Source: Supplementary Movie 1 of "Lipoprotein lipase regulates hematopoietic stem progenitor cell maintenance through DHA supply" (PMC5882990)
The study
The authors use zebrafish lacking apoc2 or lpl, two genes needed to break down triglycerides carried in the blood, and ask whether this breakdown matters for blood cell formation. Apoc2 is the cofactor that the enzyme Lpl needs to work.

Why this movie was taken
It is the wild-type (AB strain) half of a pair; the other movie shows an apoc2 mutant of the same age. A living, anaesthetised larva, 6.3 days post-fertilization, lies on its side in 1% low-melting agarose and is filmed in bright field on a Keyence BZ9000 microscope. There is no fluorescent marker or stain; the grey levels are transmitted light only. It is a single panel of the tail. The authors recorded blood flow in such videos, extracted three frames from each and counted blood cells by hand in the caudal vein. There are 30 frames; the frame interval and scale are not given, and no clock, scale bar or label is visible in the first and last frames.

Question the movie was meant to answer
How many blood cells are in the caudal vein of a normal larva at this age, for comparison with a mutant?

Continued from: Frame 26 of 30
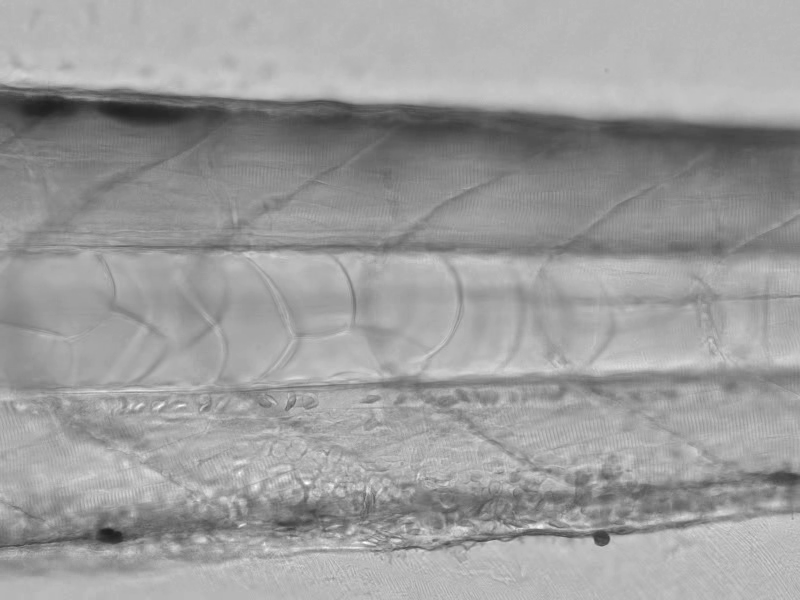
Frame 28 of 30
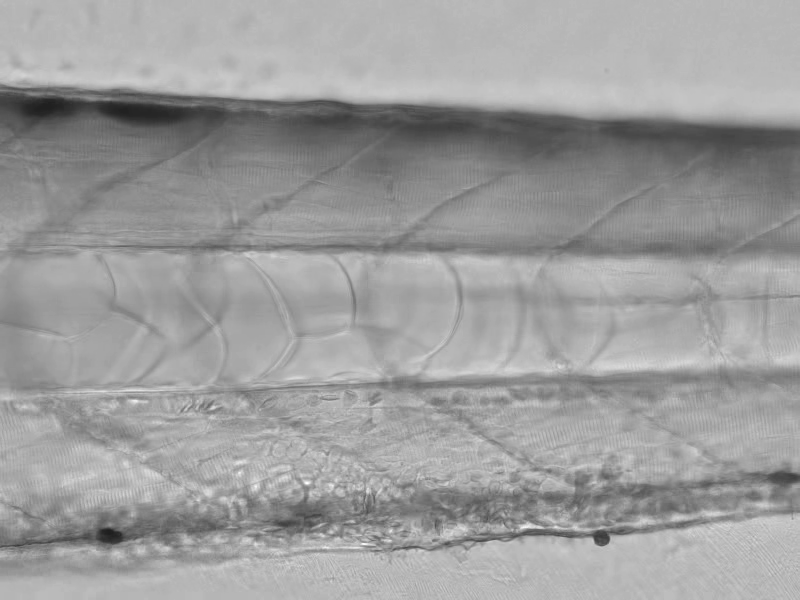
The heart keeps carrying red cells tailward through the artery, but the surge is already easing, with steps shorter in the second frame than in the first. The two cells and their leader, between the headward row and the dark group, advance by about one and a half to two cell lengths in each frame and keep their order. One cell turns from upright to nearly flat on the way, probably by tumbling, so outlines change even in cells that can be followed. The headward row also moves tailward and tightens into a compact slanted group, with few distinct cells behind it, another sign of uneven delivery.

In the tailmost intersegmental vessel, refractile profiles shift dorsally while an elongated cell crosses the notochord's ventral edge, so more arterial blood is entering. Further cells follow one another headward along the connecting vessel. The neighbouring vessel's refractile cell again edges ventrally, draining.

Venous cells continue headward in an orderly stream, a third of a cell length at a time, while the mid-tail niche and myoseptal clusters stay put.

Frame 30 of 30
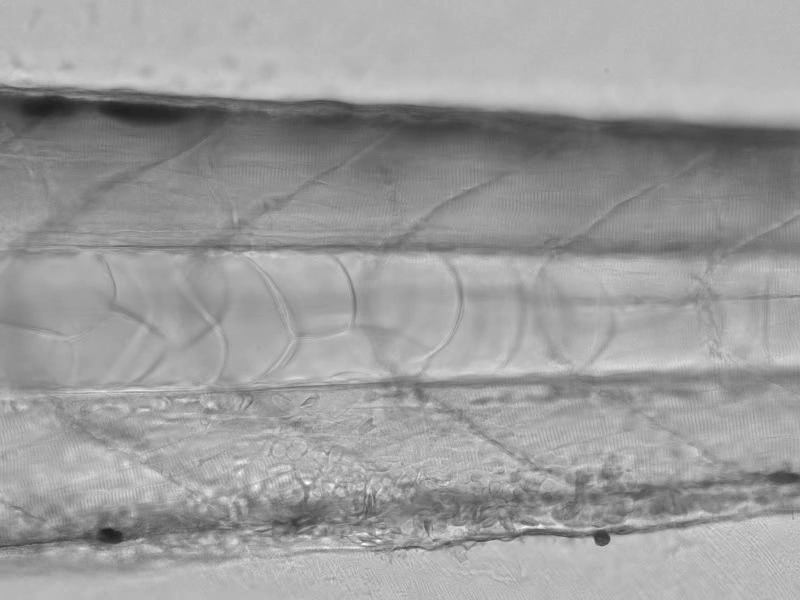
The heart keeps red cells moving tailward in the artery, but this interval falls in the weak phase of the pulse. The slanted group and the oval cell ahead of it advance by roughly one cell length per frame, and the group loosens into separate ovals. The slow phase again arrives five or six frames after the last, so the rhythm has held across the movie. The pair ahead is lost against the darker tissue at the myoseptum.

In the tailmost intersegmental vessel, refractile cells climb nearer the notochord's dorsal edge in both new frames, as expected of arterial entry, and two cells or groups now travel headward in the connecting vessel. The refractile cell in the neighbouring vessel disappears at the notochord's ventral edge, consistent with drainage.

In the vein, large rounded cells become distinct in its tailward part and slide headward with the rest, while the myoseptal clusters persist. Wild-type venous blood is thus well stocked and slow-moving, but overlap and neighbouring niche cells make any count approximate. This larva alone cannot show whether lipolysis sustains that number.

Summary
The heart sends nucleated red cells tailward through the caudal artery, and the caudal vein returns them headward beside the blood-forming niche; both directions are visible from the first frames. Arterial cells advance about one to two cell lengths per frame in a clear rhythm. Steps are longest near frames 4, 9, 15, 21 and 27 and shortest between them, recurring about every 5.6 frames, which is probably the heartbeat. Venous cells move headward by only about a third of a cell length per frame, a quarter of the mean arterial speed, and hardly pulse, fitting flow damped by the capillaries. Arterial cells come in uneven trains with real gaps. Intersegmental vessels link the two: some carry cells dorsally and others drain them ventrally. Rounded clusters at the myoseptum and dorsal to the vein hold their places throughout, probably as resident niche tissue. Without a frame interval and scale, no heart rate or absolute speed can be given.

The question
The movie answers the question only partly. The wild-type vein is well stocked: every frame shows many cells packed along the ventral side, and I would guess tens in view, but I cannot defend an exact number. Cells overlap, tumble between round and slender outlines, and lie against niche cells of similar size. Venous blood moves only about a quarter of the visible tail length during the whole movie, so three frames taken from it count largely the same cells. Averaging them reduces counting error but hardly samples new blood. Frames spaced farther apart, a fixed vein length and motion to exclude stationary cells would help. One caution is that a red cell can stall at the wall, as one did around frames 16-24, so stillness does not prove niche identity. The mutant comparison, and any role for lipolysis, cannot be judged from this larva.

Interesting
1. Neighbouring intersegmental vessels flow oppositely and are joined by a bypass. Cells enter the tailmost vessel from the artery and climb. Some then run headward along the notochord's dorsal edge (frames 6-15, and again from frame 19) and turn down into the neighbouring vessel, which drains. This fits the mix of arterial and venous intersegmental vessels known in zebrafish (PMC6737902). High confidence in the directions; the connecting vessel's identity is not known. An arterial-venous endothelial reporter would test it.

2. Capillary supply is intermittent. The headward arterial vessel dorsal to the notochord carries files of cells through about frame 14, passes a few stragglers, including a lone cell in about frames 16-24, and is nearly empty at frame 26. The most headward draining vessel empties over a similar period, while the tailmost arterial vessel carries more cells from about frame 14. Uneven entry of cells at branch points or a change in vessel tone could explain this. Moderate confidence. Longer, faster imaging of gata1:DsRed; kdrl:GFP larvae would test it.

3. Slender upright profiles at mid-tail persist from frame 1 to 30 with only slow changes of shape, close to where a side channel appears to join the vein. They could be red cells held at its outlet, adherent leukocytes, or niche cells. I am confident they persist, but not of their identity. Red-cell, leukocyte (mpx) and progenitor (cd41) reporters combined with an endothelial reporter would show what they are and whether they lie inside the lumen.

